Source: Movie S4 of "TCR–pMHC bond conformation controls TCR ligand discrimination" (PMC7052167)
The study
The authors use fluorescence resonance energy transfer (FRET) on live primary CD4+ T cells from 5C.C7 TCR transgenic mice to measure distances between the TCR and its peptide-MHC ligand (pMHC), and between the TCR and its signalling chain CD3ζ, for peptides of different potency.

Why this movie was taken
It accompanies the description of TCR at the cell surface during antigen stimulation. T cells are placed on a glass-supported lipid bilayer carrying pMHC, ICAM-1 and B7. Magenta is taken to be TCR, which the study labels with a dye-tagged anti-TCR antibody fragment (scFv); the exact dye, peptide and microscope mode (TIRF or epifluorescence) are not stated for this movie. Two panels show the same field: left, fluorescence; right, apparently the same images with yellow lines, probably tracks of spots (the study uses TrackMate). The printed clock runs from 0.00 to 3.98 min over 200 frames, about 1.2 s per frame. Printed scale bar 10 µm.

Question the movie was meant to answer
How is the TCR distributed where the T cell meets the bilayer, and does that distribution change over time?

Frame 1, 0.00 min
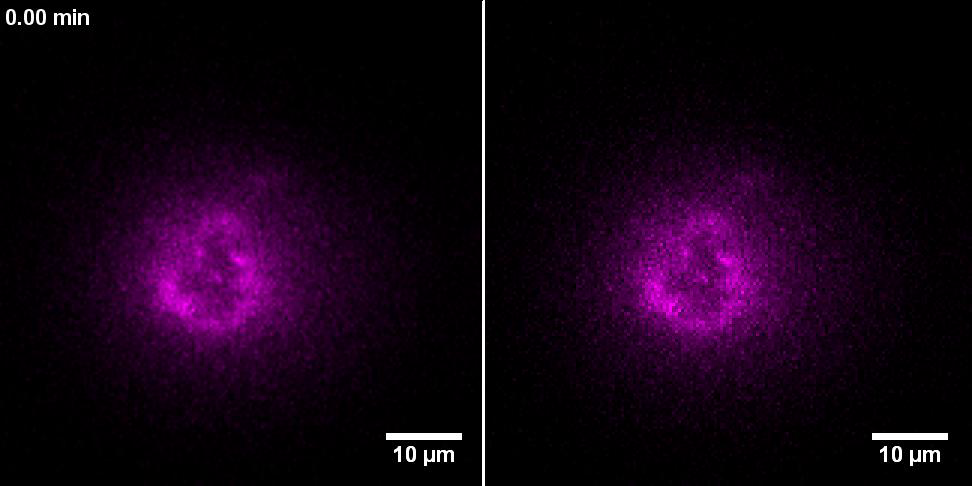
A single CD4+ T cell is resting on an artificial antigen-presenting surface, and its labelled TCRs report how the receptor is arranged near the contact. In the bilayer, pMHC can bind the TCR, ICAM-1 binds the integrin LFA-1 and holds the cell down, and B7 engages CD28 for costimulation. In other work on such bilayers, ligand-bound TCRs gather into microclusters that recruit signalling proteins through CD3ζ and its partner chains. Actin flowing inward from the cell edge, and later dynein on microtubules, carry the clusters to the centre, where they form the central cluster (cSMAC) over several minutes. The movie tests whether this cell redistributes its TCRs in that way over about four minutes.

At the start, the TCR is spread unevenly around a ring roughly 15 µm across by the printed bar, with a dense patch along one flank, a few brighter foci and a dimmer middle. The cell therefore has no consolidated central cluster yet. The foci are probably early microclusters, though membrane ruffles could look similar. The broad haze probably comes from label out of focus above the contact, so part of the ring may be the cell's side membrane. No tracks are drawn yet, and one frame cannot show movement or how long contact has lasted.

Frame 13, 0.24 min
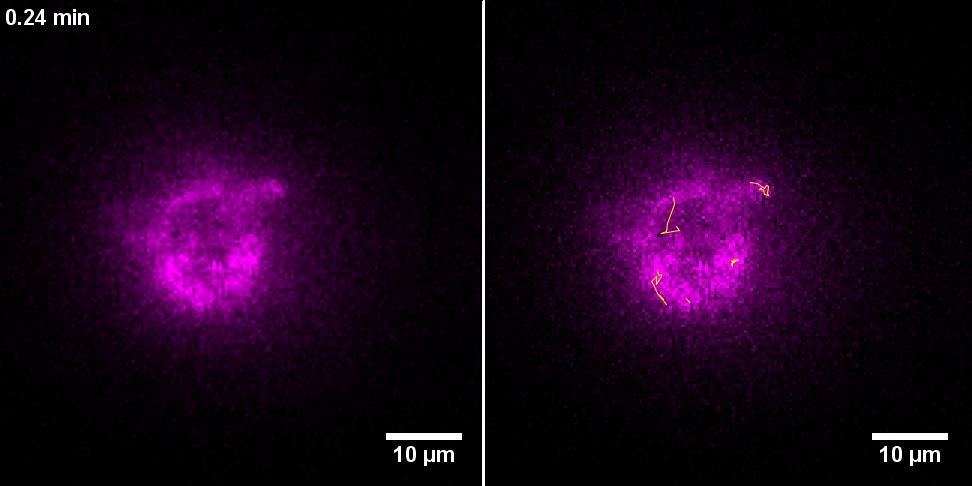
The T cell is reshaping its contact with the bilayer rather than gathering its TCRs at the centre. A TCR-rich spot appears a few micrometres outside the ring within seconds and persists. By 0.24 min the near rim has advanced about 3 µm and forms an arm reaching this spot, while the opposite rim has drawn in slightly. This is probably an actin-driven protrusion touching down, with the cell shifting that way.

TCR signal also strengthens in a crescent on the side away from the protrusion, where foci now extend inward, but the rest of the middle stays dim. Over 14 s, this probably reflects membrane flattening onto the bilayer and local receptor capture by pMHC, although a focus change could contribute.

The tracks show no common inward flow: the spot on one flank barely moves, and others wander. The longest step, about 4 µm within seconds, is far too fast for known microcluster transport and is probably a linking error or membrane movement.

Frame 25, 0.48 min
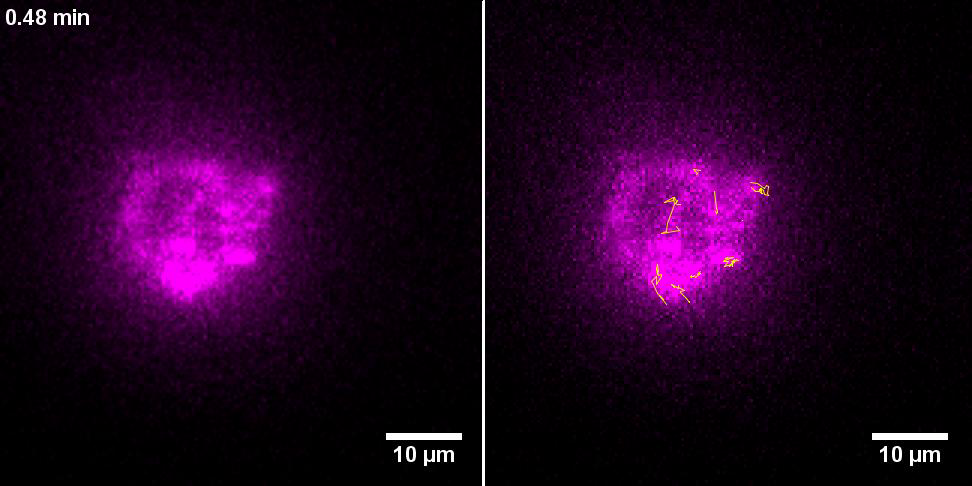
The T cell is spreading over the bilayer while its TCRs condense into larger patches. Its TCR-labelled footprint grows from about 15 to 20 µm across: a faint, diffuse margin extends on the sides away from the dense crescent by about 0.32 min, then sharpens into a rim. Foci fill the gap beneath the arm, whose tip spot holds almost still, probably as an adhesion or TCR–pMHC anchor. This favours actin-driven spreading over the directional shift suggested earlier.

The TCR crescent thickens and by 0.44 min resolves into a dense patch at the cell's edge and a smaller neighbour. Smaller foci may be merging there while new membrane contact lets more TCRs bind pMHC, though clipped brightness hides the true gain and folded membrane could contribute.

The patches remain off-centre beside a dim interior, so this is not yet a cSMAC. Most tracks stay local, and the few long steps share no inward direction, so organised central transport is not evident.

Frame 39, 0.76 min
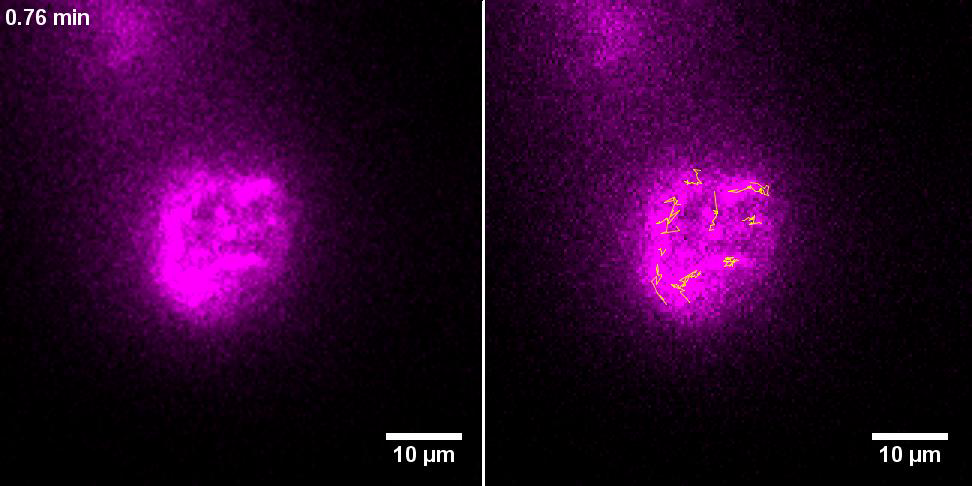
The T cell is giving up contact on one side and gaining it on the other, while TCRs concentrate into an incomplete peripheral ring. By about 0.58 min, the weakly labelled margin beside the dense patch has withdrawn 4–5 µm. The opposite rim and the edge beyond the patch then advance about 2 µm. This partly revives the directional shift I had put second to spreading, probably actin-driven extension coupled to actomyosin retraction.

From 0.66 min, TCR signal strengthens along the withdrawn flank, extending the dense patch into a band. The arm's tip broadens into a bar as the gap beside it fills. Retraction may be crowding TCRs already there, while closer contact and pMHC binding add more; folded membrane or better focus could also brighten them. The smaller patch stays almost fixed, suggesting anchorage.

Foci remain scattered in the dimmer interior, and tracks stay mostly local, so no cSMAC is forming yet. A blurred labelled object, probably a second T cell settling, appears nearby; its haze cannot explain the sharp TCR structures.

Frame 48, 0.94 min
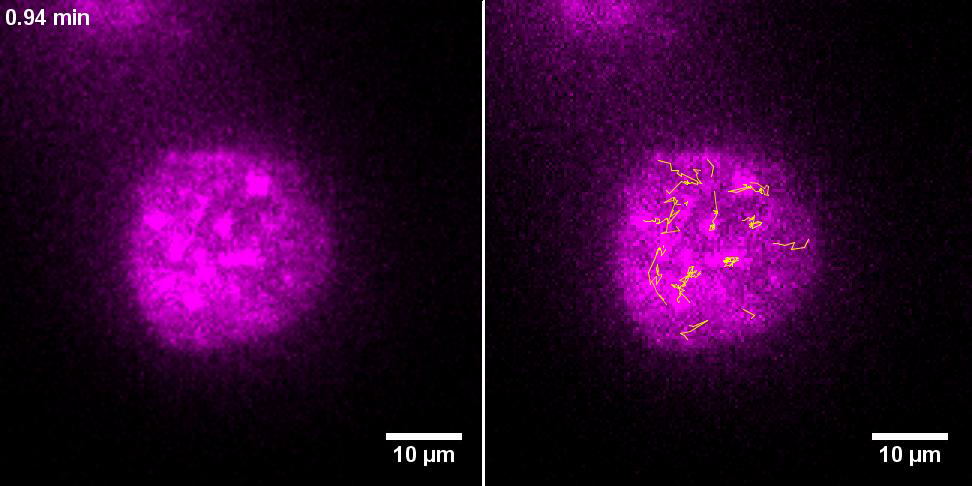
The T cell has begun rapid spreading on nearly all sides, so the directional shift suggested earlier looks transient. Its TCR-labelled footprint widens from about 18–19 to 26 µm in 11 s, nearly doubling in area. The margin beyond the former arm leads from about 0.82 min, and the other edges follow; it gains about 5 µm overall, and one track moves outward with it. Actin polymerisation with LFA-1 binding ICAM-1 probably drives this, while the cell body flattens and unfolds stored membrane.

TCRs fill the new margin diffusely, and the dense band breaks into separate foci by 0.92 min while the surrounding haze fades. Folded or raised membrane therefore probably supplied much of the band's brightness, with the persistent foci better candidates for pMHC-bound microclusters.

The bar at the former arm's tip compacts almost in place, becoming more interior because the edge passes it. Other central patches also stay put, so this is not cSMAC transport. The blurred neighbour shifts partly out of the field but stays bright at its border, so whether it is settling remains open.

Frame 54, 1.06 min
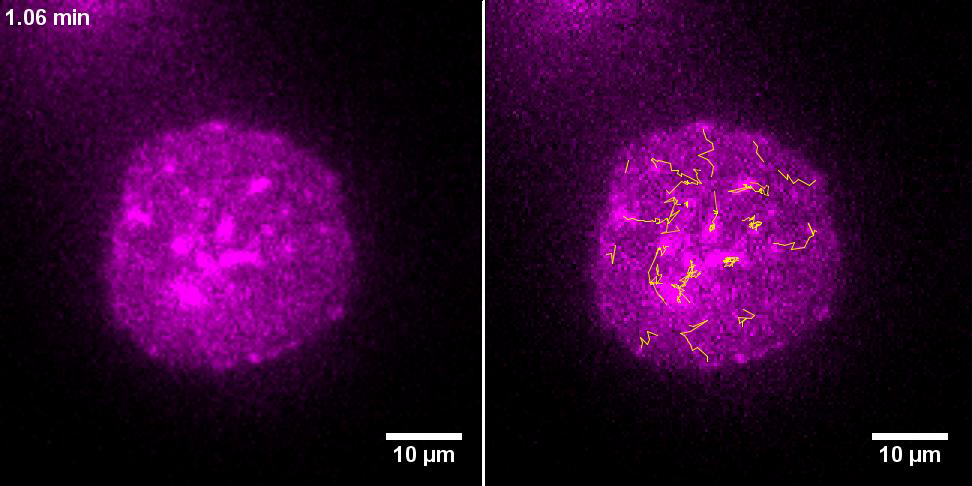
The T cell is still spreading on all sides, and its TCRs now sort into small foci at the advancing rim and larger patches that stay behind. Its footprint widens from about 26 to 32 µm in 7 s, close to half again in area. The rim advances fairly steadily at roughly 0.4 µm/s; both size and speed are high for a mouse T cell, so the printed bar may be inaccurate.

Diffuse TCR signal evens out and dims beneath the cell body, consistent with stored membrane unfolding into a thin lamella. Small foci dot the rim from about 0.98 min; they may be new TCR–pMHC microclusters, though ruffles or membrane tips are also possible. Several rim tracks run outward, as does one flank patch (2–3 µm), so the edge is carrying some TCRs.

The interior patches hold position and sharpen as haze fades; the bar appears to join a neighbouring focus. They look more central mainly because the cell expands around them, so cSMAC transport is still not shown.

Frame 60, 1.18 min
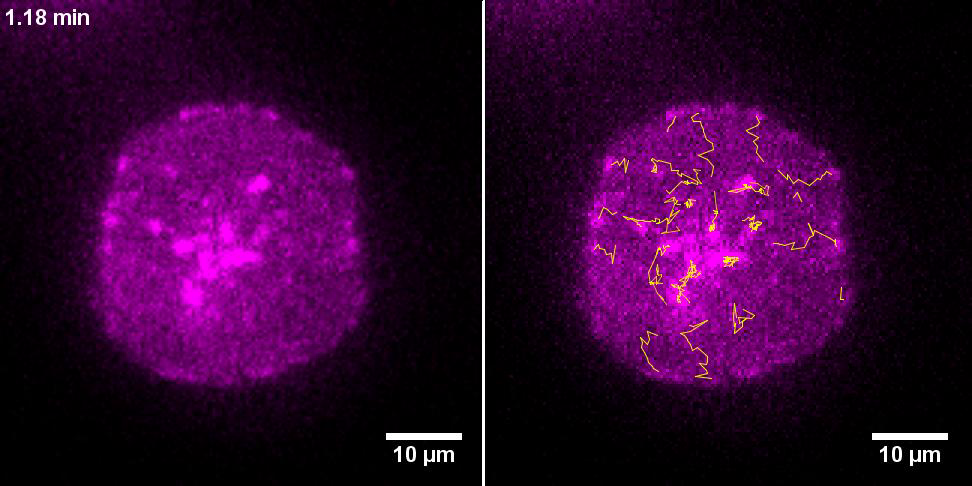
The T cell is still spreading but more slowly, and one TCR focus gives the first hint of inward transport. The footprint widens from about 32 to 36 µm, roughly a quarter more area, with the rim advancing at under 0.3 µm/s. Growing membrane tension or dwindling stored membrane is probably braking actin-driven extension.

The flank patch that had moved outward splits by about 1.08 min: some TCRs stay with the rim, while a compact focus reverses and travels about 1.5 µm inward over the next 6 s. A drawn track follows both its outward leg and the reversal. The edge beside it keeps advancing meanwhile, so local membrane retraction is an unlikely cause. Retrograde actin flow probably drags this focus, perhaps a pMHC-bound microcluster. Foci now bead more of the rim, and several rim tracks still run outward with the edge.

The lower interior patch compacts as its haze fades, and central patches look more joined, yet the bar and upper patch barely move. TCRs are therefore consolidating locally, without coordinated cSMAC assembly.

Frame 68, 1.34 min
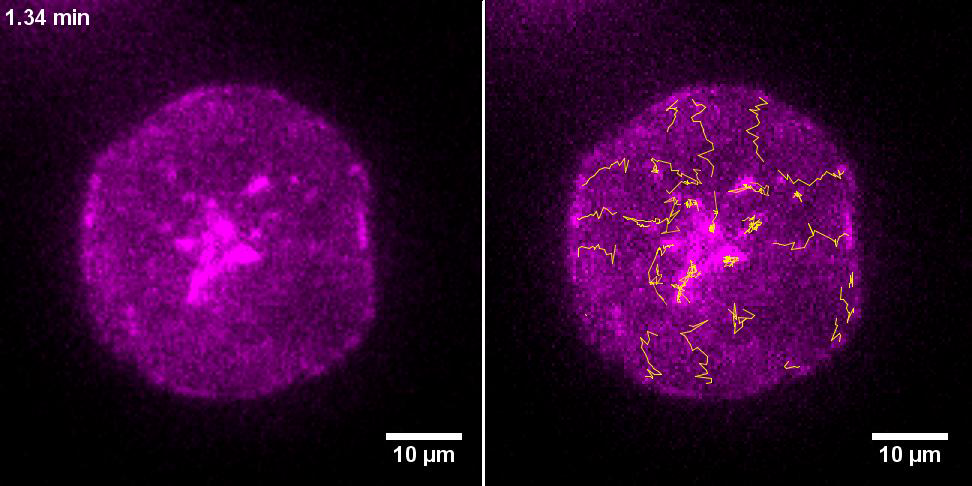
The T cell's spreading slows further while its central TCR patches join into one branched cluster. Its footprint widens from about 36 to 40 µm in 10 s, roughly a fifth more area, with the rim advancing at only 0.15–0.2 µm/s. This fits extension nearing a limit set by membrane tension or contractility.

By about 1.28 min TCR signal bridges the lower patch to the bar, then thickens. The parts barely shift, so the bridge probably reflects local receptor capture or merging of small neighbouring clusters; folded membrane there could look similar. The cluster sits near the cell's middle, but its compact tracks show confinement rather than delivery from the edge.

The focus that had moved inward continues about 1.5 µm toward the cluster, slightly dimmer but still distinct and still tracked. The edge behind it advances about 2 µm over the same time, which strengthens the case for retrograde transport of this one focus; it has not yet reached the cluster. Rim tracks still run mostly outward. Along the opposite flank, separate foci become a continuous TCR-rich band by 1.32 min, perhaps from crowding or folding where the edge advances least. The cluster could be an early step toward a cSMAC, but transport has not yet built it.

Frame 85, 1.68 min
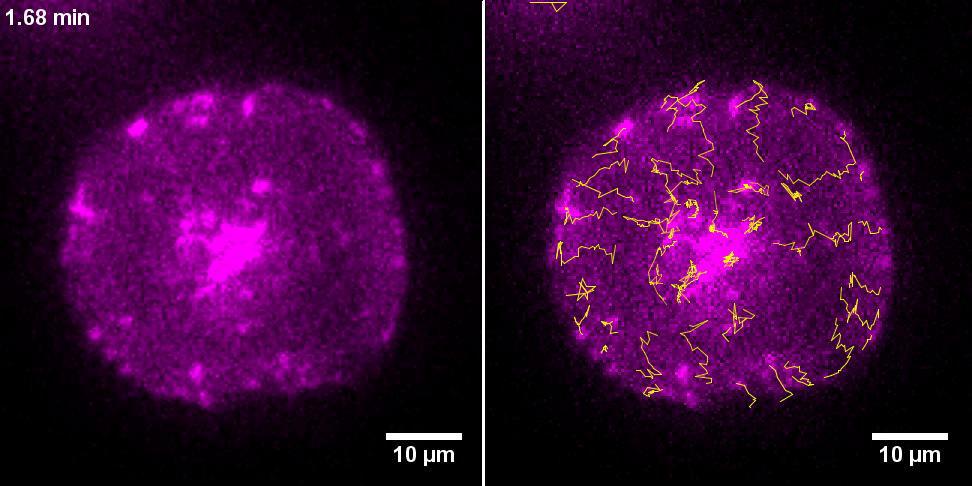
The T cell is nearing the end of its spreading, and TCR foci now move inward from several sides, one of them against an advancing edge. The footprint widens only from about 40 to 44 µm in 20 s (roughly 0.1 µm/s at the edge), and two opposite rims have stopped advancing by about 1.5 min.

The earlier flank band loosens as that edge advances, and a compact focus detaches from it at about 1.38 min. It moves about 3 µm inward while the edge beyond it gains about 3 µm, which membrane retraction cannot explain. Retrograde actin flow probably drags it, perhaps as a pMHC-bound microcluster. On the opposite side, the focus released earlier covers another 3 µm and joins the fringe of the central cluster by about 1.6 min, the first delivery of TCRs from outside it. From about 1.46 min, brighter foci build up around much of the rim, and after 1.56 min two on a stalled rim move about 2 µm inward; other rim foci stay put.

The central branched cluster compacts into a denser mass as its tail draws in about 3 µm, perhaps through local actomyosin contraction. It resembles an early cSMAC built mostly from TCRs already at the centre, with a small supply from the flank.

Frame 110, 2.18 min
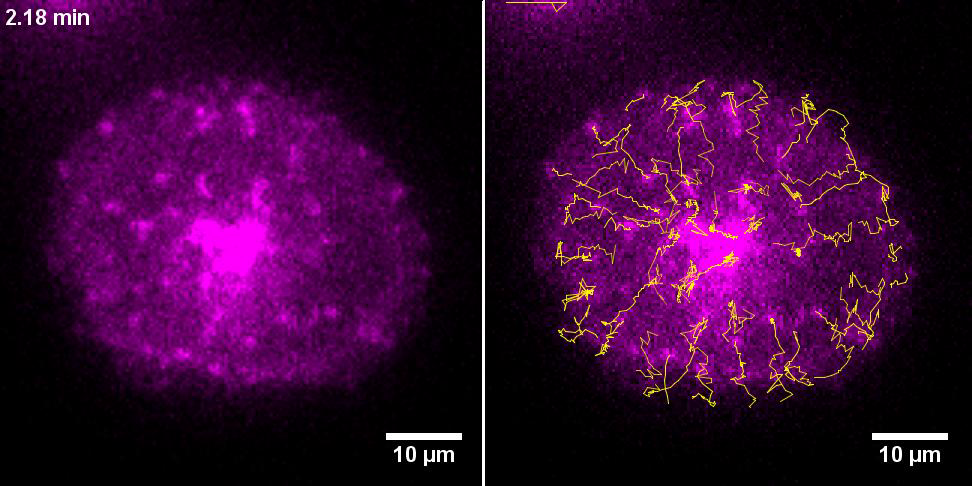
The T cell is now carrying TCRs inward from around most of its edge, so centripetal transport has become general. Rim foci detach and travel about 5–10 µm toward the centre. On one side the edge holds or advances as they go; on two other flanks it draws back about 2–4 µm, too little to account for the longer journeys. Folded or retracting membrane is therefore an unlikely main cause, and the foci are probably pMHC-bound TCR microclusters dragged by retrograde actin flow. One focus moves at roughly 0.4 µm/s until about 1.92 min, then at under 0.2 µm/s. In Jurkat T cells, clusters keep pace with two distinct inward flows, one in the outer branched actin and one in the contractile actomyosin arcs further in (PMC5560663), which could explain such a change. The absolute speeds depend on the doubtful scale bar.

The rim loses its brightest foci, and small foci now dot the zone between edge and centre. Two opposite edges still gain about 2 µm, but the withdrawing flanks offset this, so net spreading has ended.

The central cluster fills in and the patch above it stretches until it nearly joins. Most of the travelling rim foci remain several micrometres short, so this early cSMAC probably still grows mainly from nearby TCRs, with delivery from the periphery under way.

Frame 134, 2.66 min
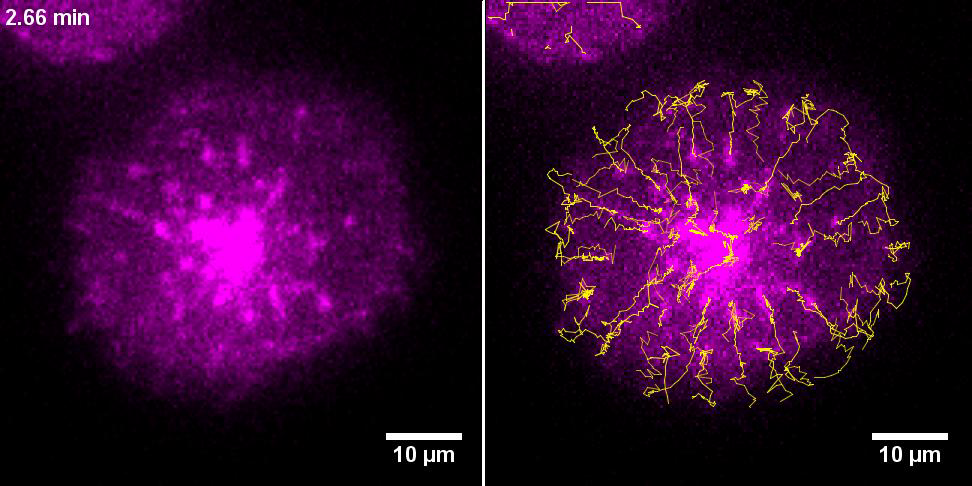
The T cell has switched from spreading to mild contraction while continuing to draw TCRs inward from nearly all around its edge. Its footprint narrows from about 50 to 46 µm across, and one flank becomes jagged, although part of the rim still creeps outward. Actomyosin contraction is probably now outpacing protrusion, with some fading at the edge perhaps exaggerating the loss.

TCR foci travel about 6–7 µm toward the centre, much farther than the edge retracts, so shrinkage alone cannot explain their movement. One covers about 4 µm in the first 10 s, then slows to roughly 0.1 µm/s. This supports the proposed handover from fast retrograde actin flow to a slower inner zone. Inner foci stretch into radial streaks, probably under that pull.

The patch above the central cluster joins it, so the early cSMAC gains TCRs from nearby, but the followed rim foci still stop short.

A neighbouring T cell advances its own sharp, TCR-labelled edge into view, so a second cell is probably spreading after all.

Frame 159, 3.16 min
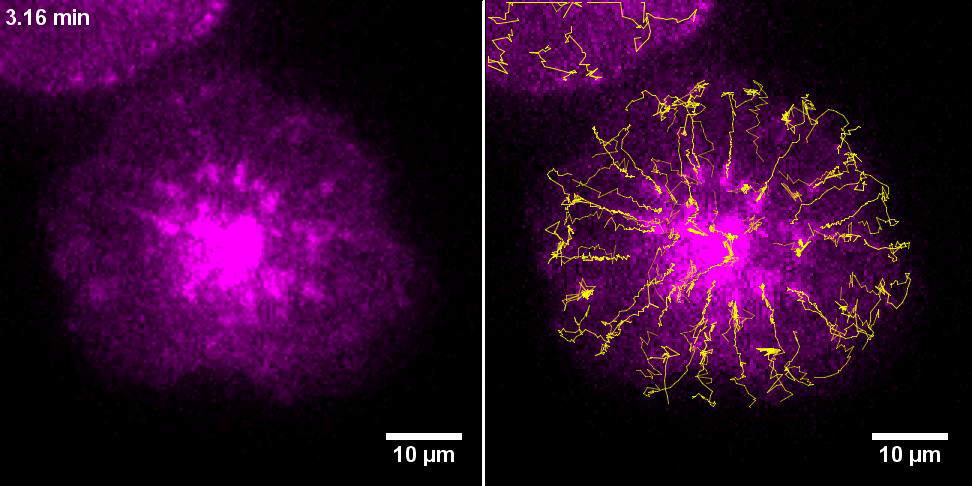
The T cell keeps drawing TCRs inward, and the microclusters now pile up in a loose collar around the central cluster. A pair of foci that came in from the rim moves about 3 µm closer, at roughly 0.1 µm/s, the slow pace seen earlier in the inner zone. Another outer focus closes in on a nearly stationary inner one, as expected if transport slows or stalls near the centre. Not all stop there: on one flank, a focus that lay about 16 µm from the centre near 1.7 min merges into the cluster's margin by about 3 min, so the early cSMAC now takes in TCRs from the periphery. A radial streak still points at the cluster, whose surroundings become denser while its core changes little in outline; clipped brightness hides any further gain. Few distinct foci remain near the rim, so inward transport now outpaces the appearance of new ones, though fading could hide weak clusters.

The contraction proposed earlier was not sustained: two opposite flanks advance about 3 µm each while another edge indents, so protrusion and retraction probably vary locally.

The neighbouring T cell spreads at about 0.2 µm/s, with small TCR foci along its rim, repeating the first cell's earlier spreading stage.

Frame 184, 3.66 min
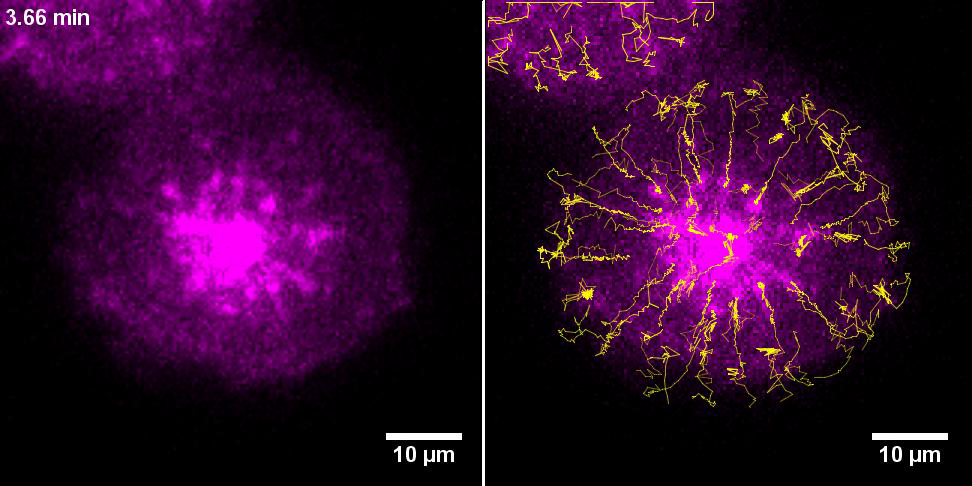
The T cell is consolidating its TCRs into a broader early cSMAC, while the collar around it nearly stalls. Collar foci on one side keep their spacing and creep inward only about 1 µm in 30 s (roughly 0.03 µm/s), slower than the earlier inner-zone pace. Actin flow probably fades near the centre, or crowding by clustered TCRs resists entry. On the adjacent flank, foci beside the core merge into a dense shoulder about 3 µm wide, so the cSMAC is growing by absorbing nearby clusters. New capture of TCRs there could contribute, and clipped brightness hides changes within the core.

The cell also becomes rounder: two margins withdraw about 2–3 µm, including part of one that had advanced, while a flank between them fills out and the edge indentation disappears. This supports local shifts in protrusion and retraction.

The neighbouring T cell's advance slows where the cells meet. Its rim loses its bead-like outline and foci appear behind it, perhaps beginning their own inward transport.

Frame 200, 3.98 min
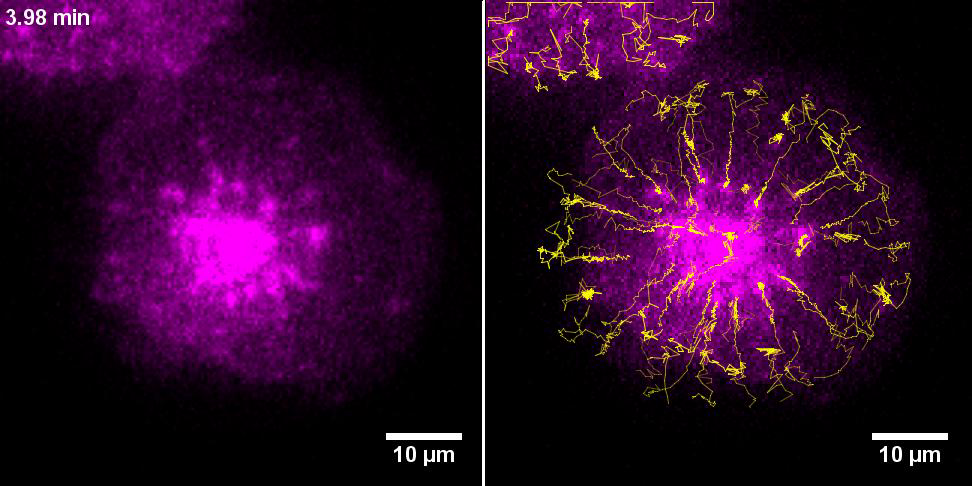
The T cell shifts its contact sideways while its early cSMAC stays in place and fills in. One margin withdraws about 4 µm in 19 s, mostly before 3.8 min, leaving early rim tracks outside the cell, while the opposite margin advances about 3 µm at a fairly steady pace. Local actomyosin contraction opposite actin-driven extension probably drives this. The cluster is now off-centre toward the withdrawn flank, so it is probably anchored by TCR–pMHC binding or the cytoskeleton beneath it.

Gaps between the core and its shoulder close, making the cSMAC broader and more continuous through merging or new capture. Most collar foci barely move, supporting the inner-zone stall; on the advancing side a smeared collar patch compacts into one focus. The neighbouring T cell's near margin draws back slightly at most.

Over four minutes, the cell has gone from scattered peripheral TCRs, through spreading and rim microclusters, to inward transport. The radial tracks record that flow. The core began mostly from TCRs already nearby and took in a few travelling foci, but many microclusters have still not entered it.

